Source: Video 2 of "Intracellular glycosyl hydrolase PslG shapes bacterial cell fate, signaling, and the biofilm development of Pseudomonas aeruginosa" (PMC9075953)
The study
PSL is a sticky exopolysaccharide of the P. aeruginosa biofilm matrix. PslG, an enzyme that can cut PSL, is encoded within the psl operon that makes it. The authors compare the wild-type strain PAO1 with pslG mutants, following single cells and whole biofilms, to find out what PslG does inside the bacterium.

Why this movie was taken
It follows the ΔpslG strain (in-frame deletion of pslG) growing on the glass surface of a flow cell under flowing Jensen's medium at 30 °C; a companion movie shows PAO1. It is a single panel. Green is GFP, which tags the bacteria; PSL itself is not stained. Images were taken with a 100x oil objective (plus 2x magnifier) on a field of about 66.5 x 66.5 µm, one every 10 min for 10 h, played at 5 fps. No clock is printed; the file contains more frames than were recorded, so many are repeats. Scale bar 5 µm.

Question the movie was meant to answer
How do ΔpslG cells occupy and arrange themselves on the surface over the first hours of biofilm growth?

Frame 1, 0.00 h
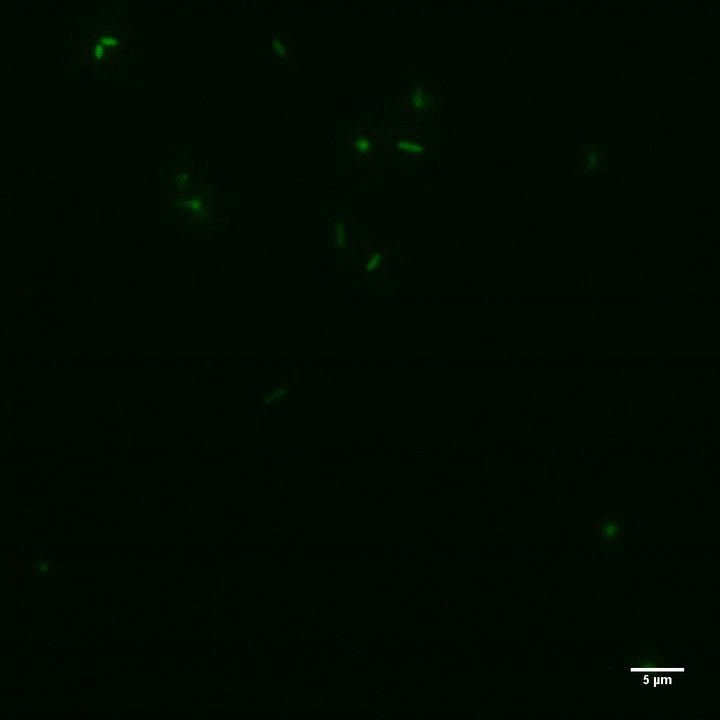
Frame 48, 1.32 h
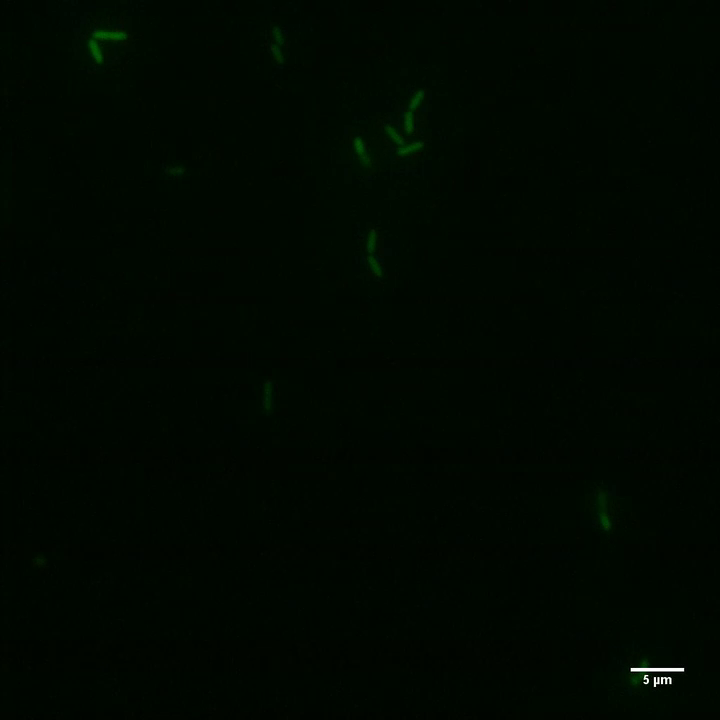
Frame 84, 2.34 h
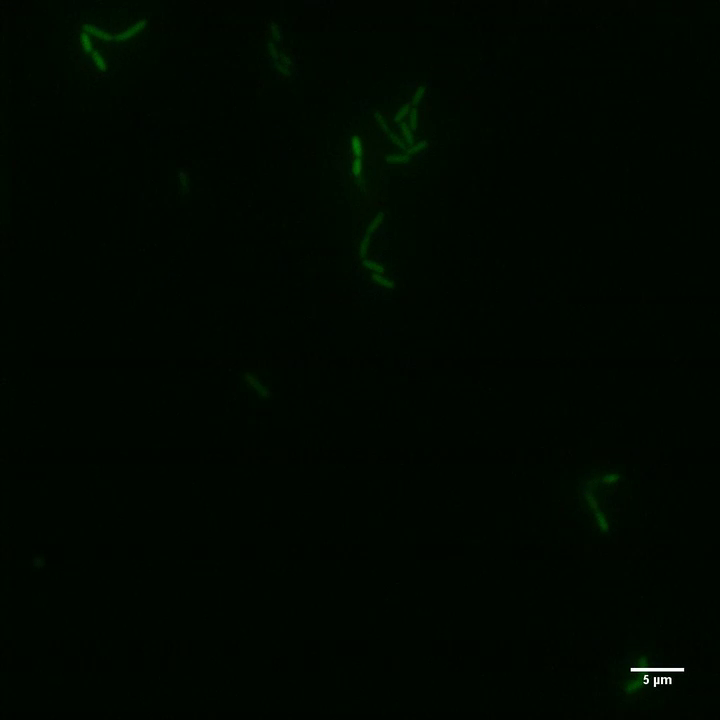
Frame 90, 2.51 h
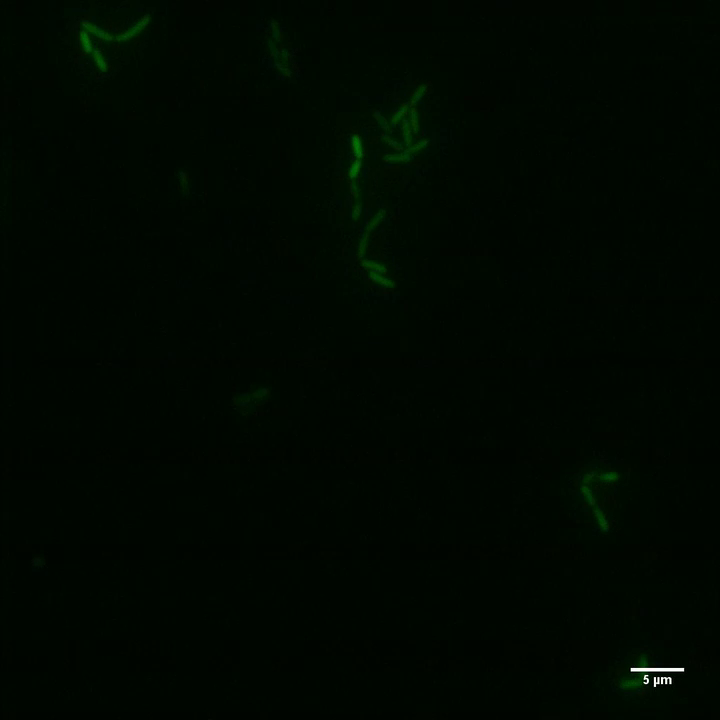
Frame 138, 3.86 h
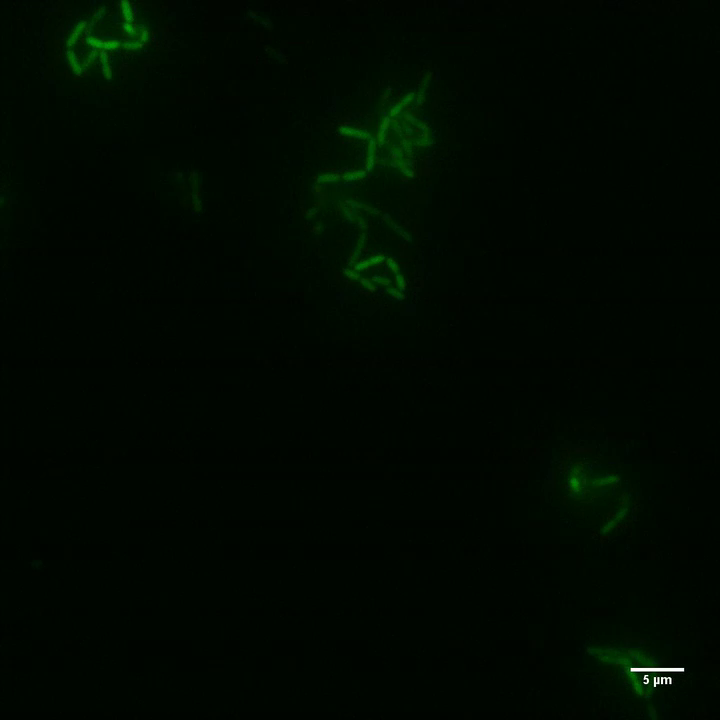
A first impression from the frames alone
GFP brightness goes with attachment: bright lineages stay and chain, dim ones pivot, thin out or leave. Seen: the firmly held founders that become chains are mostly the brighter ones. The dim cells, even when flat and sharp, tend to pivot, shift or disappear. The dim founder in open glass swings until about 2.9 h and is then lost. The dim upper-centre family forms a short chain by 2.3 h, then dwindles by about 3.9 h, while the bright families hold. Later outliers are dim and mobile too. There are exceptions: some main-group cells are dim yet held. Known: surface-attached P. aeruginosa vary from cell to cell in c-di-GMP and matrix output. Inference: GFP content may act as a proxy for a physiological state (growth rate, plasmid copy number, or time on the surface) that also sets adhesion, giving two subpopulations in one mutant. A small height difference above the glass could produce the same link.

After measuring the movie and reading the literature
Bright founders held; one clone split both ways
In one movie of bacteria lacking pslG, 8 of 9 bright starting cells stayed put while none of 4 dim ones held firmly, and in one family two equally bright sisters became a bright, fixed branch and a dim, swinging one; the link was absent in three of six families, in late arrivals and in the normal strain.

The first reader noticed that bright deltapslG families stay and dim ones swing or leave. This holds for most founders in this one movie, but not as a general rule.

What speaks against it comes first. Among late arrivals, brightness does not predict how long a track lasts (rho 0.05, n=89), and PAO1 shows no link although its cells are bright. Within families, brighter cells held better in three of six (UL, LR, D) and not in A, B+C or UC. One bright founder left at once.

What remains: of 13 scored founders, 8 of 9 bright ones held and 0 of 4 dim ones held firmly. Aperture flux over all 13 gives p=0.034, from one field grouped after viewing. Bright and dim flat founders have similar widths, so height above the glass is unlikely to be the whole story. Dim founders were not simply lost: one swung for 2.8 h near one spot, and another site was still occupied at 4 h. The upper-centre family held while fading, then loosened; bleaching contributes, since a stationary dot faded similarly.

The clearest case is one clone. Founder D's daughters were equally bright at e7. By e19 one branch was about 19 and a clean cell of the other 67, at similar width. The branches separated in brightness by e14-15; overlap between exposures for the dim branch fell from a mean of 0.85 to 0.62 from e16, while the bright one stayed near 0.86. This order suggests, in one clone, that brightness did not merely follow swinging. It does not show cause: the bright branch is also the folded, crowded one.

What the GFP reports is unknown. The paper says GFP-tagged. Its resources table lists only the c-di-GMP reporter pCdrA::gfp, but omits strains it evidently used, so this decides nothing. The paper plots reporter brightness of daughters and argues that high-c-di-GMP daughters stay, without following brightness against residence; Fig 3F only shows the bright clusters. Armbruster and colleagues already showed the lineage link in PAO1 with a declared reporter.

The likeliest reading is another case of that known relation, imperfectly seen. New, if it repeats, would be sisters in a linked deltapslG chain splitting both in brightness and in hold. Replicates, the construct's identity, a second constitutive colour and z-stacks are needed.

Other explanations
1. Crowding or contact raises GFP, so brightness follows holding (about 30% as main direction). For: D's bright branch is the folded, side-by-side one; clusters brighten after e22. Against: founders already differ at e0-e1; UC packs side by side at e12-15 without brightening.

2. Tag plasmid copy number or loss, with retention linked by chance (about 25%). For: wide spread, three families without a link, no antibiotic stated for the flow medium in the passages read. Against: slow divergence of equal sisters over 2 h.

3. Focus or height (about 10%). For: blurred swinging frames are dimmer (width to 11 px or more), left-2 and right were blurred, and part of A and LR is visibly out of plane. Against: similar widths of bright and dim flat cells; flux still differs.

4. Bleaching and growth dilution. Real: a stationary dot falls 36 to 15 by e20, like UC. Cannot explain D's rising branch.

5. Measurement bias: dim objects can give smaller masks and lower overlap. Partly answered: UC at 23-41 gave overlap mostly 0.86-0.97 to e10, and D's upper branch gave 0.85 at similar brightness before swinging.

6. Small numbers: 13 founders, one field, post hoc groups.
(The percentages overlap and are judgements.)

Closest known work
PMC6615863 (Armbruster 2019, opened at keyword passages): in PAO1, families with higher PcdrA::gfp move less (rho -0.53) and detach less (rho -0.45). Same: brightness and holding go together by lineage. Different: declared reporter, many PAO1 families, 4+ generations. Left as possibly new here: deltapslG, and one chained clone whose equal sisters split.

PMC6029103 (opened at keyword passages): unequal Psl expression gives fast- and slow-attaching PAO1 cells; initial attachment, not later residence.

PMC3861689 (abstract opening only): a phosphodiesterase partitioned at division makes c-di-GMP unequal; no holding test seen.

PMC9075953 (source, opened): daughter brightness by reporter, not linked cell by cell to residence.

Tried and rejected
General brightness-residence rule: fails per track in late arrivals and PAO1 and in 3 of 6 families. PAO1 pooled rho 0.48 at e12-24 not kept per track. Two fixed founder types: contradicted by D. Dim means quickly lost: contradicted by open glass and left. Focus as whole cause: not supported by width or flux. Family box fluxes: too noisy. A first within-clone test in a check gave faulty brightness values (no bright group) and was discarded; its D branch series was separate code and is kept. Tracker broke for merging bright families (UL length 3 although visibly held). Several side-by-side fits in a check were contaminated and not used.

